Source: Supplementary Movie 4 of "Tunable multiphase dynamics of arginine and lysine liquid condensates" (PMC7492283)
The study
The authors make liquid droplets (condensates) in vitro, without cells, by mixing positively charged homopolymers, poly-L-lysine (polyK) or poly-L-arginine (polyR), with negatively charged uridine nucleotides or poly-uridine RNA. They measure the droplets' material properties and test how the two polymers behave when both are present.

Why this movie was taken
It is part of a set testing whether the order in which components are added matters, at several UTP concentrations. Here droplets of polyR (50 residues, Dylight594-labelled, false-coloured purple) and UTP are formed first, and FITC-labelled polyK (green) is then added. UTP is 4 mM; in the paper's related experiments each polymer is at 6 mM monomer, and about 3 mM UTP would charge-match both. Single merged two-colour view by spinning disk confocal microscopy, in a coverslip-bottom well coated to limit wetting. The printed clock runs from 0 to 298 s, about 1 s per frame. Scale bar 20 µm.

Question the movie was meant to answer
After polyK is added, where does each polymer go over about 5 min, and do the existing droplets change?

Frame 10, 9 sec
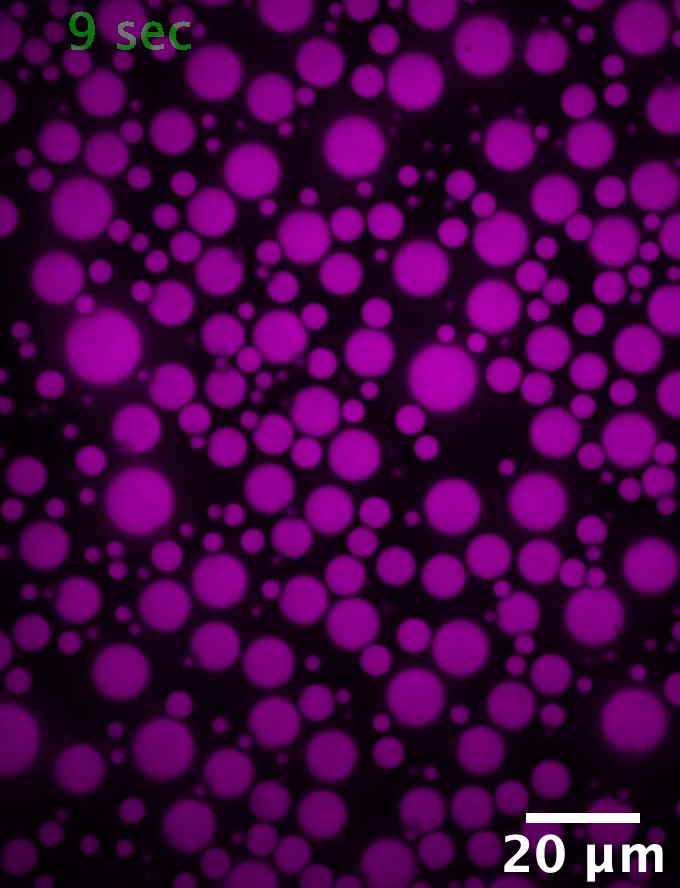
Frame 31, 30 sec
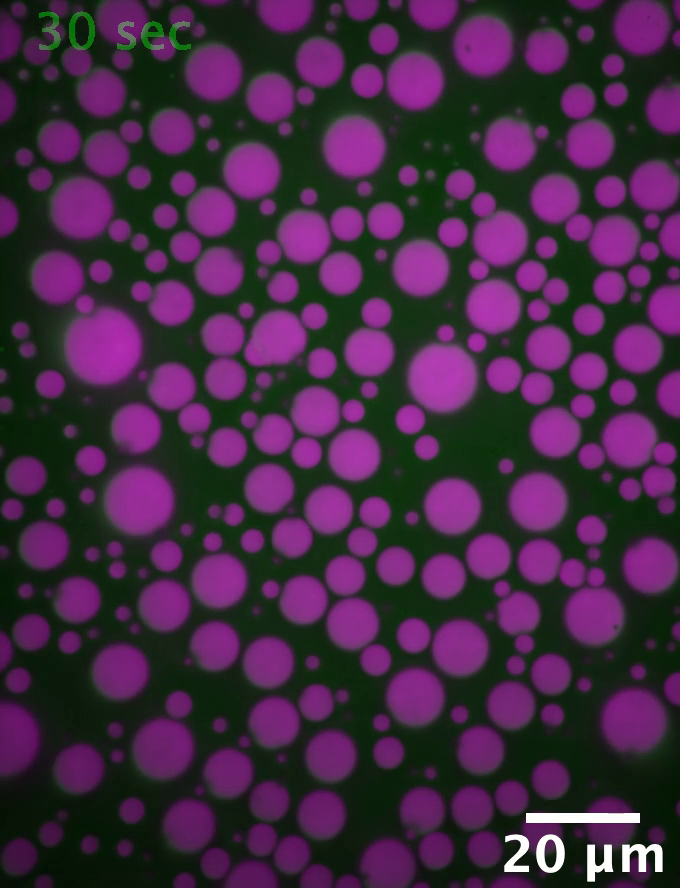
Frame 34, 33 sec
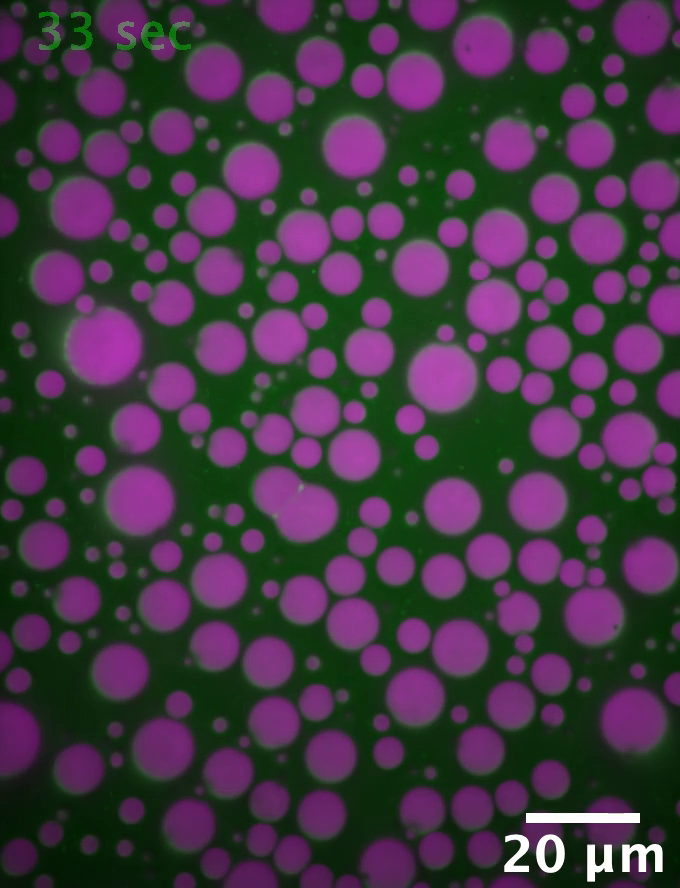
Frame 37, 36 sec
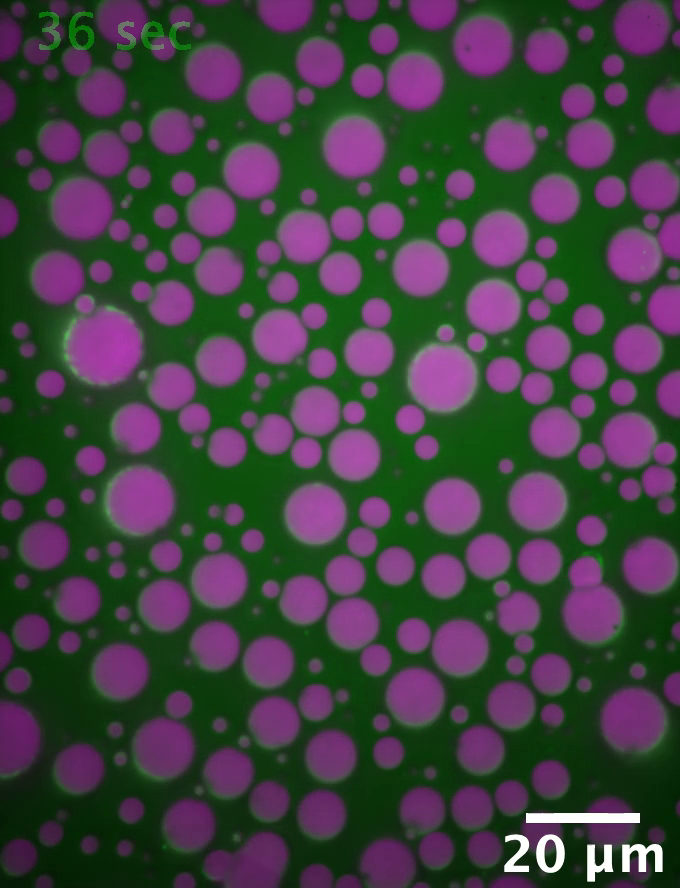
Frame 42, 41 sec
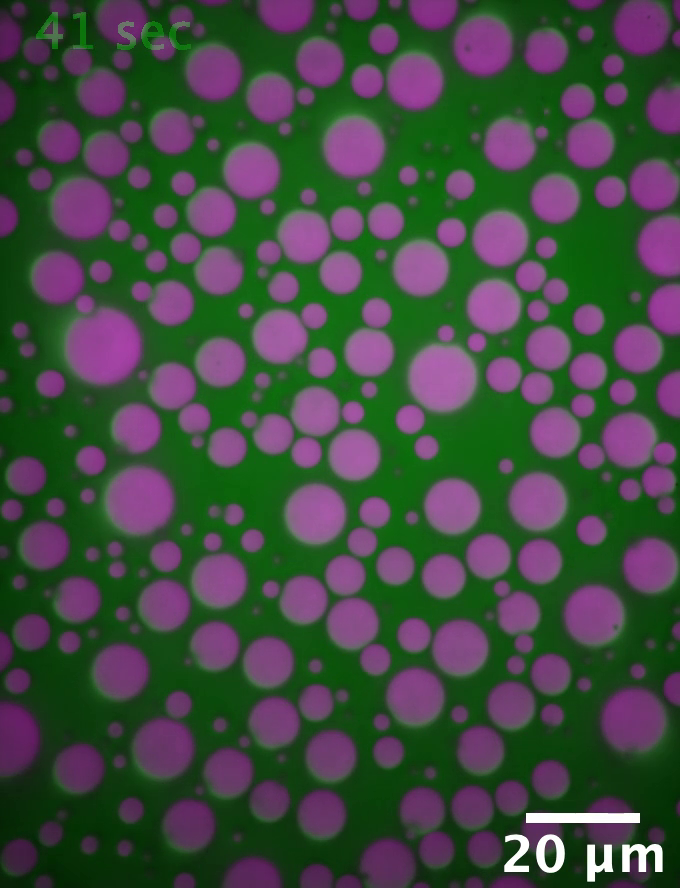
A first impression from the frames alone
Short-lived polyK-rich beads form on polyR droplets and vanish as polyK in solution keeps rising. Seen: FITC specks gather on tiny polyR droplets at about 30-33 s. The largest droplets then carry a beaded FITC rim that is clear at 36 s and absent by 41 s, while FITC in solution climbs. Known: polycation/nucleotide phases can redissolve when one charge is in excess. Inference: polyK/UTP domains may form only while the local polyK:UTP ratio passes through a condensing window, so the field samples a re-entrant phase boundary in time. The beads suggest a second phase that only partly wets polyR, not a smooth adsorbed layer. The endpoint alone would miss this state. Alternatively, polyK/UTP droplets formed higher in the well and landed on the tallest droplets.

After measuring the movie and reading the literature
A polylysine coat flashes on, then vanishes
When polylysine reaches ready-made polyarginine/UTP droplets, bright polylysine beads and rings appear on the surfaces of many of them (at most 143 of 218 measured) for a few seconds and then disappear, although polylysine signal around them keeps rising.

PolyK added to ready-made polyR/UTP droplets does not simply stay outside them. In this 4 mM UTP movie a coat appears first and lasts a few seconds. The green-only view shows beads on large droplets and closed rings on many small ones. Both of the two largest droplets traced carry beads: the left one has 4, 9, 1 and 0 at frames 34, 37, 39 and 40, at fixed angles, while green outside rises from 65 to 74. At most 143 of 218 droplets show a transient rim; 44 show a strong one. A permanent crescent on off-centre droplets is optical.

The flash occurs in 3 of 3 movies at 1.5-4 mM UTP, one field each: clear at 4 and 3 mM, faint at 1.5 mM. At 15 mM there is no flash; polyK arrives as preformed drops and shells last on some polyR droplets.

The cause is untested. UTP was not labelled, polyK was not held at fixed levels, and there is no UTP-free control. My best reading, about even odds, is a polyK/UTP liquid that condenses while polyK is scarce relative to free UTP and redissolves as polyK overshoots. At 4 mM, bead time follows the arrival of in-focus polyK across 20 tiles (Spearman 0.87). That supports it in 1 of 3 movies: at 3 and 1.5 mM the value is -0.17 and -0.19, and at 3 mM beads come later where total green rose earlier (-0.72). A front crossing the field may add to the 0.87. When green later falls to bead-onset levels, no beads return. Bleaching, lost UTP or slow renucleation could explain this, but simple reversible re-entrance is not shown. UTP level and speed of influx also change together.

PolyR taking UTP from the coat is the main rival; polyR dissolves polyK droplets in the reverse order, but over a minute or more. Landing, adsorption without a second phase, and stock aggregates are less likely but open.

The source text says that "initially no change is observed"; its only figure found for this order shows 1 and 24 h. Premixed shells at 3-15 mM are in Fig. 4. The nearest known dynamics are fuelled shells lost as active peptide falls. What is new is a seconds-long coat after simple addition, lost while polyK signal rises. I score it a new case of a known kind.

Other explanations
1. PolyR outcompetes polyK for UTP, so the coat loses UTP rather than meeting excess polyK (about 25%; could act together with the first). For: polyR strips UTP from polyK droplets in the paper, and polyK droplets dissolve in Movie 8. Also fits beads not returning. Against: there it takes a minute or more, here 2-3 s; but these beads are far smaller, and polyR is already condensed.

2. PolyK-rich droplets formed higher in the well and landed (about 10%). For: polyK arrives as preformed drops at 15 mM; some free specks are seen at 4 mM (frame 33), and 7-12% of spots lie off polyR at the 3 mM peak. Against: smooth growth at fixed angles on the droplets traced.

3. PolyK adsorbs on negative droplets and leaves or spreads after charge reversal, with no second phase (about 10%). For: thin closed rings on small droplets. Against: discrete beads on the large droplet. Bright filled spots at 3 mM look like more than a layer, but whether each sits on a tiny polyR droplet was judged by eye only.

4. Aggregates in the FITC-polyK stock (about 3%). No UTP-free control exists. Against: dissolution within seconds and the surface pattern.

5. Optics, focus or compression (about 2%). Explains the lasting crescent, not beads that come and go without a frame jump.

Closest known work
PMC7492283 (source; opened by passages): same components and polyK-outside-polyR arrangement as a lasting or hours-late state; says no initial change.

PMC9828839 (opened by passages): nearest in dynamics. A chemically fuelled peptide forms a pSS core with a pU shell; the shell forms after about 20 s and is lost at about 9 min as active peptide falls, swelling and detaching. Same: a temporary outer liquid on a more strongly bound core, set by polycation level. Left as new: a coat lasting seconds, after simple addition without fuel, lost while polycation signal rises, in the polyK/polyR/UTP system.

PMC12232295 (opened by passages): UTP/pLL shell dissolves on NaCl while UTP/R10 cores stay. Same phases and selective shell loss; the trigger is salt, and it does not end by itself.

PMC7683531 (opened by passages): polyion and nucleotide coacervates; passages gave no excess-polycation dissolution test.

PMC8179374 (abstract only): a monotonic enzyme-driven pH change makes droplets appear, grow and dissolve; different trigger, no coat.

PMC7870978 (abstract only): competition for a shared partner sets biphasic morphology; no transient coat.

Dissolution of coacervates by excess of one charge is established knowledge. I found no open paper mapping polyK/UTP in this way.

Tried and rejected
Droplet size as the clock: no clear relation of peak time to radius at 4 mM (0.15, p = 0.08); weakly negative at 3 mM (-0.17, p = 0.03). Loss is later on larger droplets (0.23 at 4 mM, 0.59 at 3 mM), but the optical crescent inflates this. Position matters: beads peak later lower in the 4 mM field (0.52) and further right at 3 mM (0.42), so a front crosses the field; shared direction may itself give part of the 0.87 tile correlation.

Total green as local polyK: rejected at 4 mM (0.06) and reversed at 3 mM (-0.72). A common threshold across movies: not supported. Spot position and retention as evidence: rejected, because optical rims score alike.

At 1.5 mM tile times are noise and the spot counter mainly finds gaps between droplets (59-85% off polyR, but 23% at frame 15 and 52% at frame 16). That flash rests on the view and fine structure 0.9, 3.4, 2.0, 1.1 at frames 14-17. Late dark vacuoles were not studied.

